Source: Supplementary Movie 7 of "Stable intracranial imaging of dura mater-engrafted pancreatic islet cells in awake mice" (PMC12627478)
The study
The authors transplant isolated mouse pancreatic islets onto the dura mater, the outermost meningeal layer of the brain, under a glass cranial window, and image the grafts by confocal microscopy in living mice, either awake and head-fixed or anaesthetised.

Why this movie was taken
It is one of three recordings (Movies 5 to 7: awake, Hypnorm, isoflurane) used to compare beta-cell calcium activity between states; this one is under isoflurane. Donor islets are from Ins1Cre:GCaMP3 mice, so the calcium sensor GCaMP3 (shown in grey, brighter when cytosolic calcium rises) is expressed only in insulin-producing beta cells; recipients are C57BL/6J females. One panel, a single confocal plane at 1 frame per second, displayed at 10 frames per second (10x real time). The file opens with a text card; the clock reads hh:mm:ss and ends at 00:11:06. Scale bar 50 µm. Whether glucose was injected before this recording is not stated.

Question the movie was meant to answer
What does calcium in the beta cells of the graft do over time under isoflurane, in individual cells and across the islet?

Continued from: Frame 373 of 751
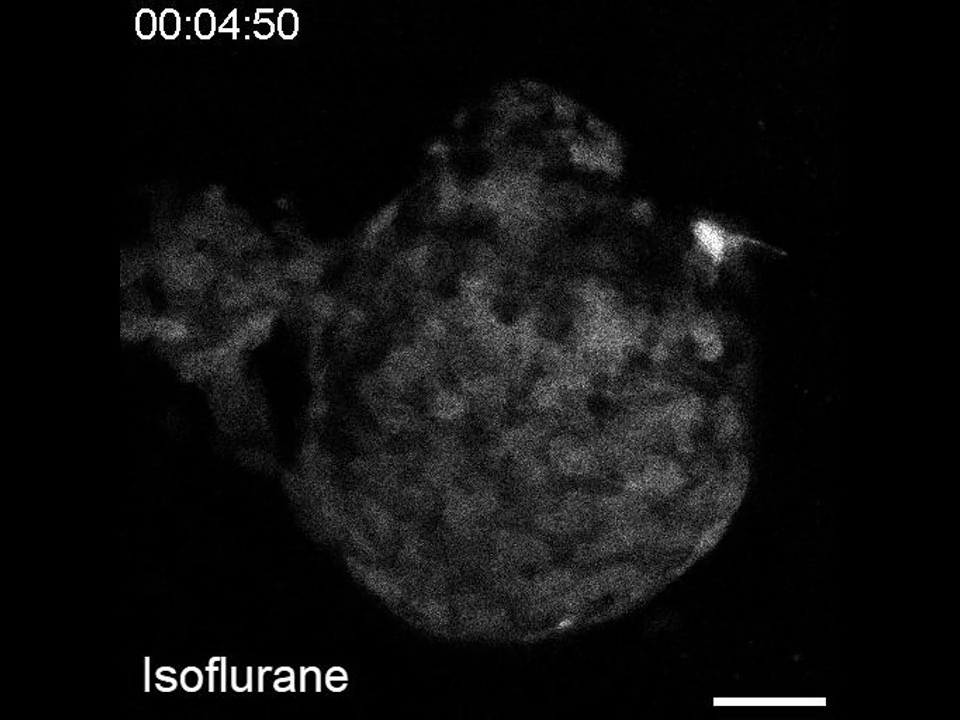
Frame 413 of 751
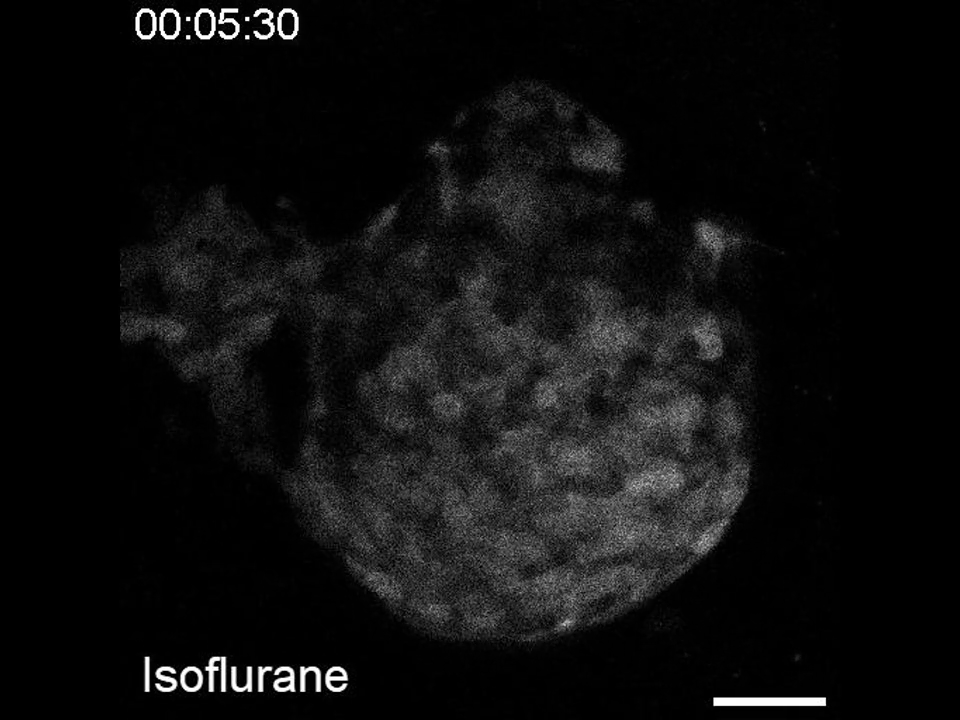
The beta cells complete the active phase of a third calcium cycle, and repolarisation starts to sweep across the islet. GCaMP3 is high across the main body at about 298 to 318 s, some 110 to 115 s after the second plateau. The upper lobe and the group below it then lose calcium first, near 324 to 328 s, followed by the main body's upper half and the side lobe, which are about halfway down by 330 s, while the lower half and the elongated cluster by the curved cleft are still raised. The edge of the fall moves at roughly 20 to 25 µm per second, at the slow end of calcium wave speeds reported in other islets (PMC3554663). That is the first clear wavefront here, and it ends the active phase rather than starting it. The spur, the earliest of the main groups to fire, declines throughout.

Neighbours still differ: the hook-shaped group below the spur is among the brightest near 318 to 322 s, as the spur fades, and of the two round mid-islet cells the one nearer the side lobe dims first. The detached patch beyond the lower margin is on from about 298 to 322 s. Regions probably run similar metabolic and KATP cycles, with gap junctions aligning them only loosely.

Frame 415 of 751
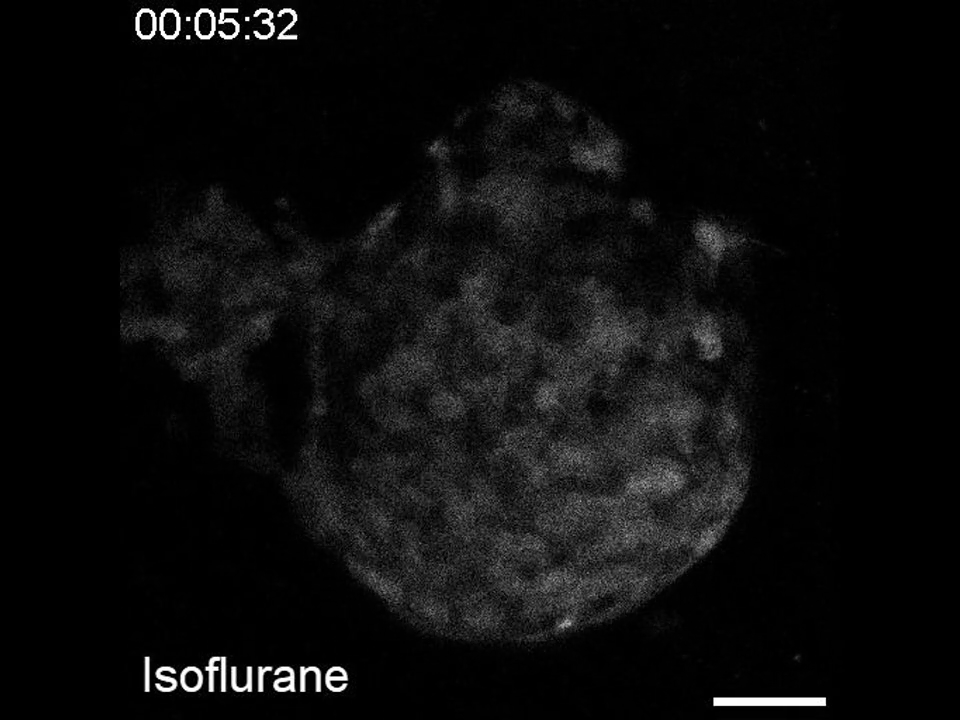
The lower half of the islet now joins the repolarisation: between 330 and 332 s its beta cells lose about a fifth of their calcium signal, after holding on while the upper half faded. The elongated cluster by the curved cleft and the hook-shaped group below the spur dim too but still stand out, and the spur and the bright cell in the upper lobe, already low, change little. The fall that began near the upper lobe has thus reached the opposite side of the main body within about 8 s.

A drop this quick fits many coupled cells closing their voltage-gated calcium channels in quick succession, with pumps then clearing the calcium. The clefts and margin hold their place, so movement is not needed to explain it. Similar fast falls came near 80 s and at 212 to 220 s, each late in an active phase, which makes a fast, shared ending a regular part of this islet's cycle.

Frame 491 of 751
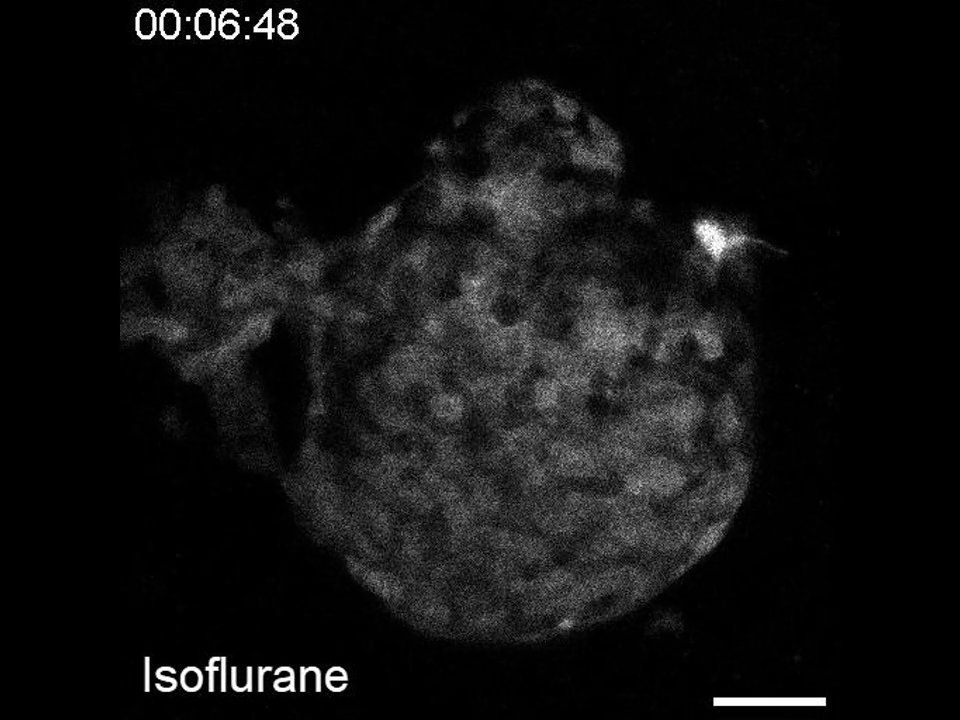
The beta cells pass through another silent phase and launch a fourth shared calcium rise. GCaMP3 falls across the main body and side lobe by 346 s, bottoms out at about 358 to 382 s, then recovers by 394 s and climbs strongly by 408 s. The third rise began roughly 115 to 120 s earlier, so the shorter period has held.

The outlying regions start together this time. The upper lobe, the group below it, the side lobe and the spur all reach half their rise at about 392 to 396 s, some 5 to 8 s before the main body, whose upper and lower halves rise in step. The spur becomes the most intense by 402 s, and its thin outward process stands out, but it no longer starts alone. Beside the base of that process a neighbouring cell gives its own brief flare, up at 402 s, brightest at 404 s and nearly over by 408 s. The single cell between the upper lobe and spur, which fired early in the last two cycles, stays silent.

The side lobe has now preceded the main body in every rise, which suggests a stable difference in threshold or supply, but not necessarily a pacemaker driving the rest. The detached patch beyond the lower margin switches on again near 400 s.

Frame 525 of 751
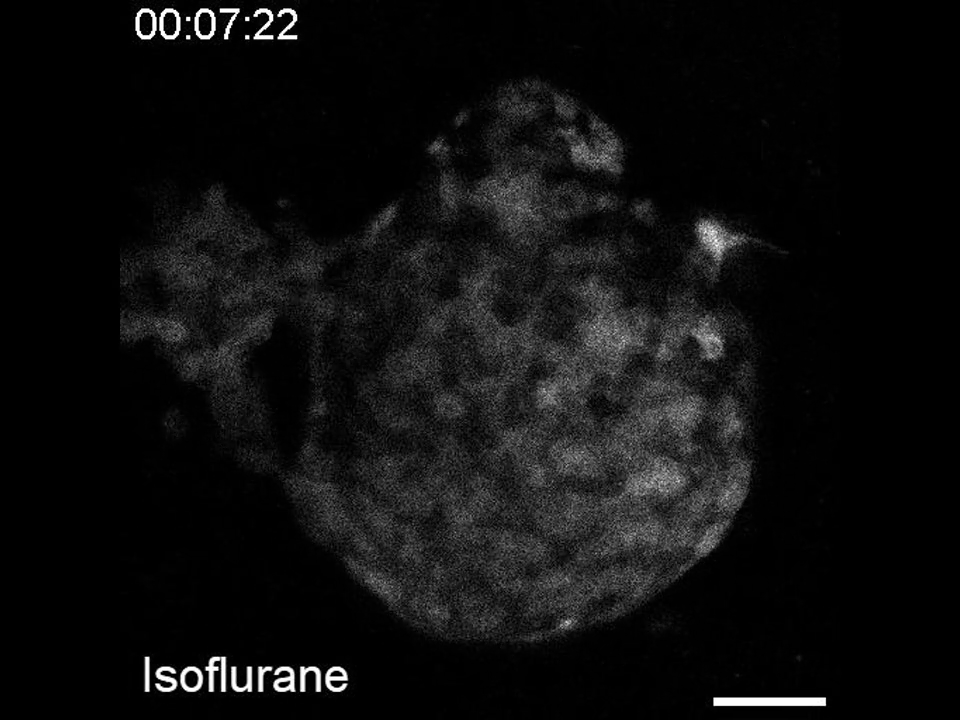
The beta cells complete a fourth active phase and begin another graded repolarisation. GCaMP3 is high across the main body from about 408 to 426 s, roughly 110 s after the third plateau, then declines through 442 s. The spur fades for most of the interval, with a brief second rise near 440 s. The main body's upper half, and above all its flank toward the side lobe, dims ahead of the elongated cluster by the curved cleft and its neighbours, which stay raised, as does the hook-shaped group. The side lobe itself holds until about 440 s. The upper lobe runs the other way, still gaining calcium to a peak near 436 s before it drops by 442 s.

The late persistence of the same clusters in successive cycles suggests a stable regional property, perhaps slower potassium-channel reopening or better fuel supply, rather than chance. Coupling does not erase such differences even locally: of the two round mid-islet cells, the one nearer the side lobe loses most of its excess by 436 to 442 s while the other still stands out. Because the upper lobe brightens while the main body falls, defocus cannot explain the decline. The detached patch beyond the lower margin stays on until about 438 s.

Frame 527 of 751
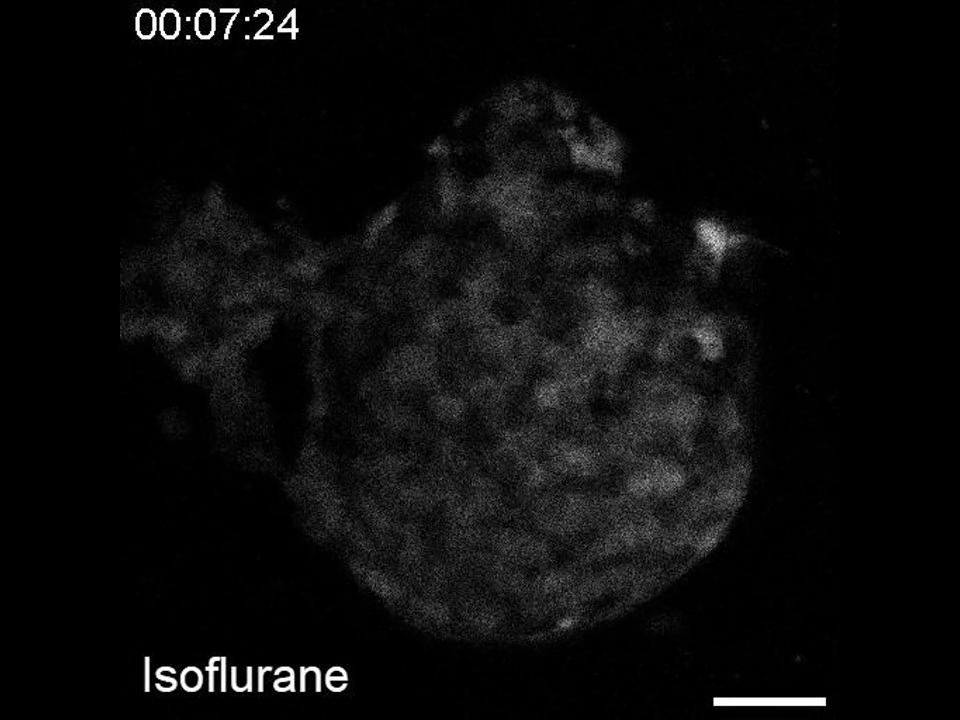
The late-persisting beta cells now join the repolarisation, as the fourth active phase ends in another fast, broad step. Between 442 and 444 s, GCaMP3 drops by more than a quarter across the main body's lower half, and the elongated cluster by the curved cleft and the hook-shaped group also dim, though both still stand out. The remaining round mid-islet cell loses about a fifth of its brightness too, and the upper lobe continues the fall it began a few seconds earlier.

This step comes about 112 s after the similar one at 330 to 332 s, so it falls at the same point in the cycle. That timing favours many coupled cells closing their calcium channels almost together, ending a slower, region-by-region decline; calcium pumps would then clear the cytosol.

The bright spot on the lower margin fades at the same moment. It has risen and fallen with every cycle, so its dimming is part of the shared calcium fall and not a sign of lost focus.

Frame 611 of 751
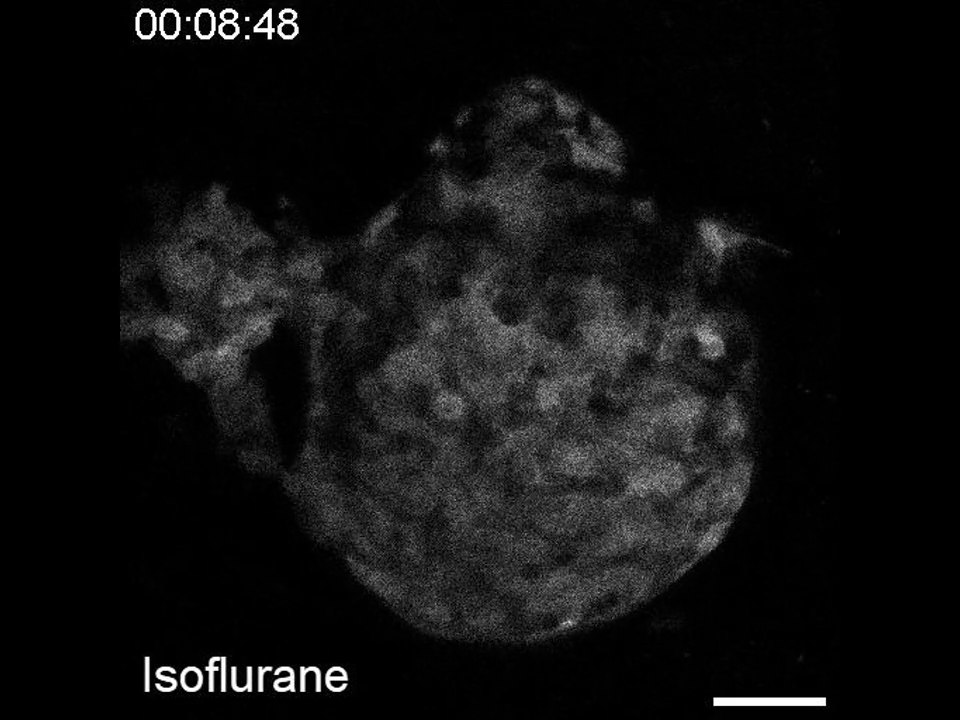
The beta cells pass through a fourth silent phase under isoflurane and begin a fifth shared calcium rise. GCaMP3 sinks across the main body to a low, nearly even level at about 472 to 500 s, recovers modestly by 514 s and climbs strongly by 528 s, roughly 120 s after the previous rise.

The side lobe clearly leads: it starts near 504 s and reaches half its rise about 10 s before the main body, the widest lead so far in a place it has held in every cycle. The upper lobe and the group below it come next. The main body's halves rise together. The spur brightens only slightly, so its strong response in the last two cycles was not a fixed property. Strength that changes while the period holds fits many loosely coupled oscillators better than one pacemaker region.

The single cell between the upper lobe and spur fires through the silence: it rises in steps from about 446 s, peaks near 494 s and is nearly back to rest when the others rise. The ring-like cell beside it is also raised from about 450 to 484 s, and the detached patch beyond the lower margin pulses from 496 to 507 s. These cells are probably poorly coupled and run on their own clocks.

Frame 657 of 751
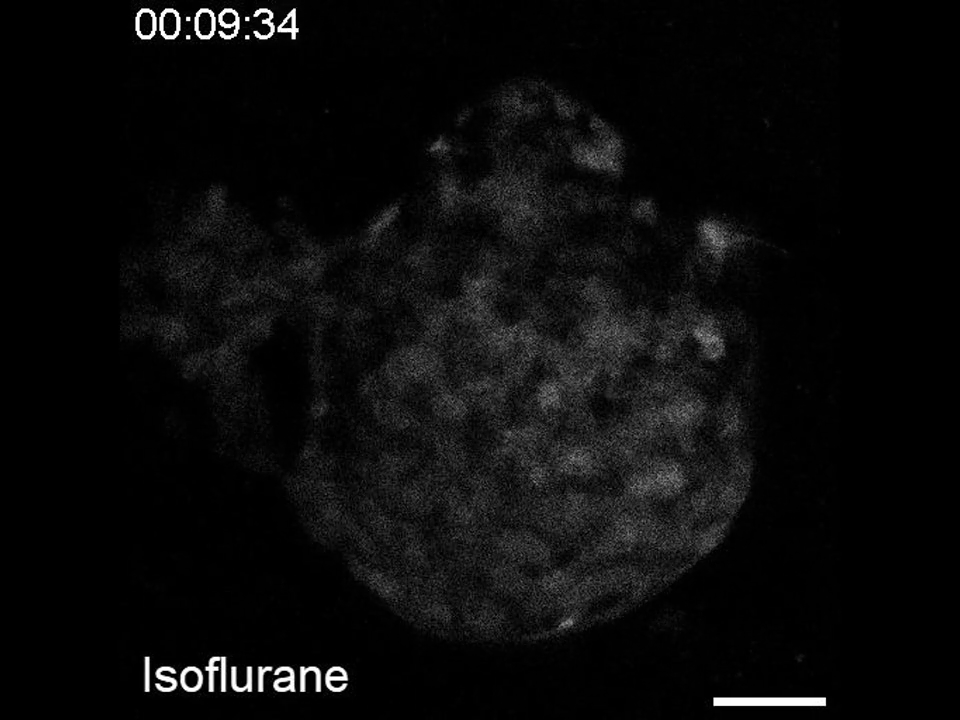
The beta cells complete a fifth active phase under isoflurane and begin to repolarise. The side lobe, which led the rise, also leads the fall: its GCaMP3 signal declines from about 530 to 536 s and is low by 558 s, while the main body holds a plateau at about 536 to 558 s. Since one region empties of calcium while its neighbour stays raised, this is a phase offset between loosely coupled regions rather than defocus. Within the upper lobe one small cell flares at 538 s.

The upper lobe and the group below it drop at about 562 to 568 s, and the main body follows steeply between 566 and 574 s, about 125 s after the previous fast fall, so the period is slightly longer this time. Many coupled cells probably close their calcium channels within seconds, and the lower-margin spot falls with them.

Local order repeats: the round mid-islet cell nearer the side lobe loses its excess by 566 s while the other is still bright, and the elongated cluster by the curved cleft and the hook-shaped group still stand out at the end. Exit order thus looks as reproducible for these cells as the side lobe's early start, while the other regions change place from cycle to cycle.

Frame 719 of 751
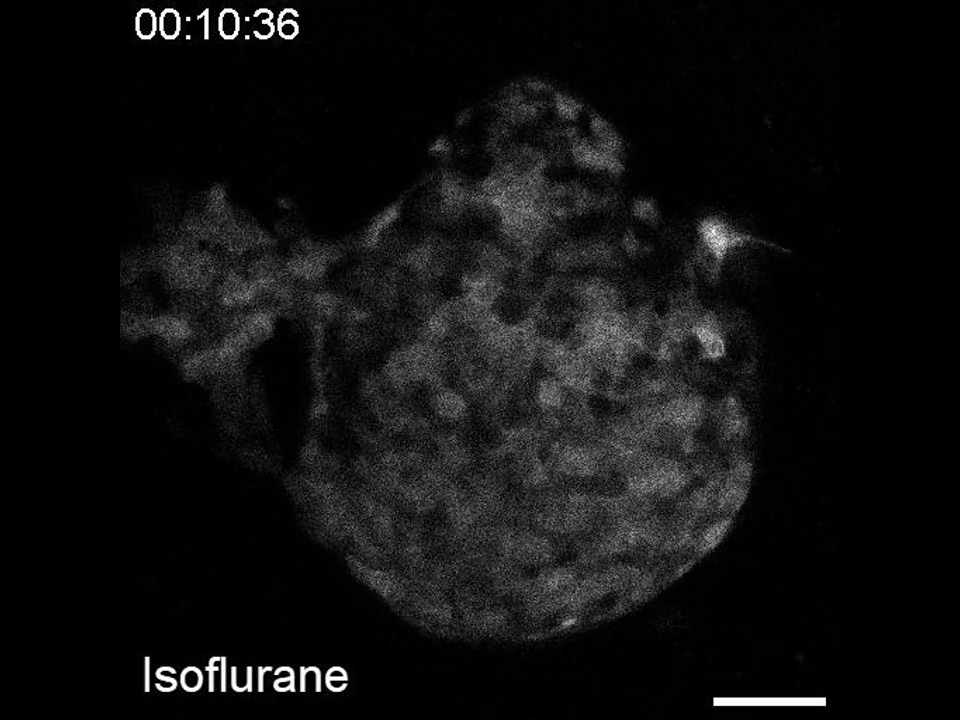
The beta cells complete a fifth silent phase under isoflurane and begin a sixth shared calcium rise. GCaMP3 keeps falling across the main body to a low at about 594 to 614 s, recovers modestly by 626 s and climbs strongly by 636 s, roughly 110 s after the fifth rise, so the cycle length varies little. In the midst of the silence the detached patch beyond the lower margin pulses from about 590 to 603 s.

The spur leads strongly: it brightens from about 606 s, is most intense at 620 to 622 s and has eased by 636 s, while the main body is still rising. Its early, intense response therefore recurs but is not invariable. A lower threshold or better supply with weak coupling would explain this. The side lobe is next, at half its rise by about 624 s, then the upper lobe and the group below it, and the main body's two halves last, near 632 s.

The round mid-islet cell nearer the side lobe rises within about 3 s of its partner, so its habit of leaving early points to a shorter active phase more than to a general phase lead. The ring-like cell near the spur begins to brighten again by 636 s.

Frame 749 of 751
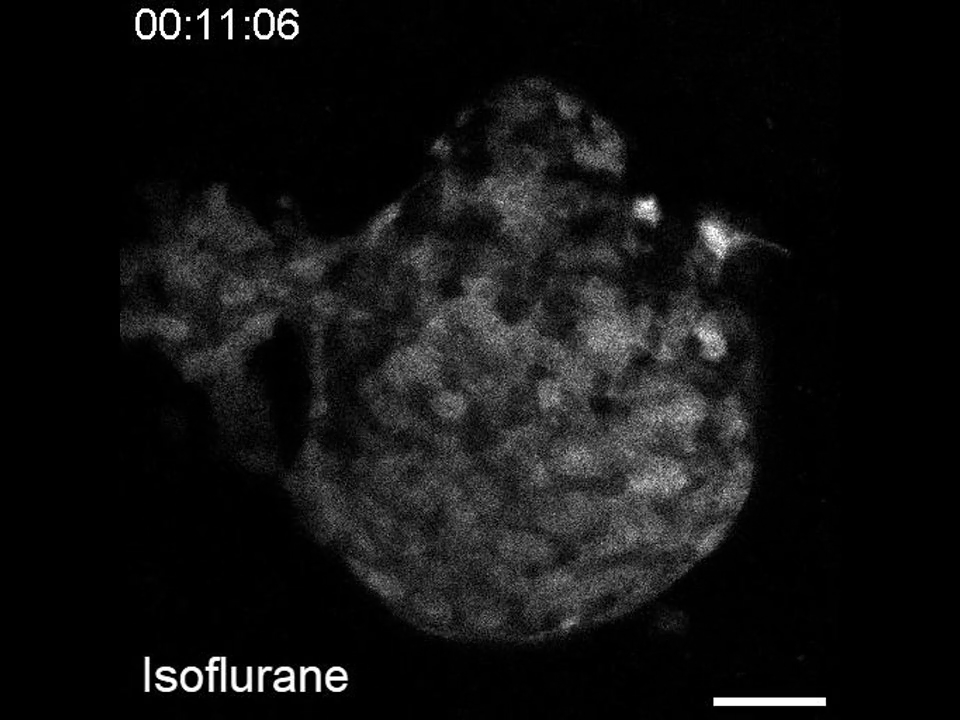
The beta cells hold a sixth active phase under isoflurane, and the recording ends before its fast repolarisation. The main body reaches a plateau by about 646 to 660 s, with the elongated clusters by the curved cleft and the hook-shaped group standing out. Its lower half eases by about 15% by 666 s, while the upper half stays high until the last seconds. The side lobe holds level, so it does not lead an exit here as it did in the fifth cycle. The clusters persist, as in earlier cycles.

Individual cells add their own events: one on the margin near the clusters flares at 650 s and is mostly down by 652 to 656 s, and the spur, which had already led this cycle, flares again at 662 s. The single cell between the upper lobe and spur climbs during the active phase and is brightest at the end. It skipped the first and fourth cycles and fired through the silence before the fifth, so it probably runs nearly independently of the islet. The detached patch beyond the lower margin is on again from about 648 s.

Six shared rises, roughly 110 to 140 s apart, show that isoflurane leaves slow oscillations intact here, with loose coupling. Whether it weakens them needs the awake recording.

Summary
The grafted islet works as a set of loosely coupled calcium oscillators. In islets generally, glucose metabolism closes KATP channels, beta cells depolarise, calcium enters and insulin is released, while connexin 36 passes current between neighbours.

Under isoflurane, the beta cells start quiet, then raise calcium from about 18 to 20 s. Five full cycles follow, with main-body plateaus near 42 to 66, 186 to 202, 298 to 318, 408 to 426 and 536 to 558 s; a sixth, at about 646 to 660 s, is only easing when the recording ends at 666 s. Cycles last about 110 to 140 s, with active phases of about 45 to 50 s at half height. Each ends in a steep fall (about 80, 217, 332, 443 and 571 s), probably coupled repolarisation. The pattern of cells stays the same across these falls, so they are not focal jumps. The plane does drift slightly in the first few minutes, so amplitudes of early and late cycles compare poorly.

Regions keep their own timing. The side lobe precedes the main body in every rise, by about 5 to 10 s. The upper lobe and the group below it lag the first rise by 20 s but lead the second by 15 s, and clusters by the curved cleft usually fade late. In the third cycle the fall sweeps from the upper lobe to the lower margin at roughly 20 to 25 µm per second.

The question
Under isoflurane, most beta cells show slow, repeated calcium oscillations that are shared across the islet but offset between regions by seconds to tens of seconds. Some cells add brief flares or run nearly independently. The movie answers this clearly for this one plane of one islet: compare the silent phases (frames 325 to 349, 441 to 465) with the active ones (frames 269 to 285, 491 to 509), and see the side lobe empty before the main body in frames 619 to 641. It answers only partly for coupling, since cells outside the plane are unseen. It cannot by itself show whether isoflurane weakens activity. In the companion awake recording, of what looks like the same graft, the main body also oscillates, with longer cycles (about 145 to 160 s) and longer active phases (about 70 to 80 s). Glucose, recording order and display scaling are not given here, so this difference cannot be credited to isoflurane, and insulin was not measured.

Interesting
A small patch just beyond the lower margin, separated from the islet by a dark gap, switches on and off eight times (from about 30, 90, 216, 298, 400, 496, 590 and 648 s). Four of these pulses come while the islet is silent or has just fallen. It is probably a detached beta cell or two, an uncoupled control showing that this tissue can oscillate without the islet's timing. I am confident of the independence, less of the cell number. Volume imaging would show whether a contact lies out of plane, and connexin 36 staining whether it is coupled.

A single cell between the upper lobe and spur fires near 152, 276 and 494 s and again at the end, but skips the first and fourth cycles, and a ring-like cell beside it has long plateaus of its own. Both are probably poorly coupled. Photobleach recovery of a gap-junction dye would test this.

The spur cells, which bear a thin outward process, lead the main body strongly in the third and sixth cycles, rise with the other outlying regions in the fourth, and respond only weakly in the second and fifth. In other islets the cells that start a wave also lie at the periphery and change from cycle to cycle (PMC11820133). Ablating the spur or the side lobe would test whether either drives the rest.

The round mid-islet cell nearer the side lobe leaves the active phase before its partner in all five completed cycles, by about 2 to 10 s, although the two rise within about 3 s of each other. Exit order may reflect stable metabolic or channel differences; a metabolic sensor in the same cells would test it.

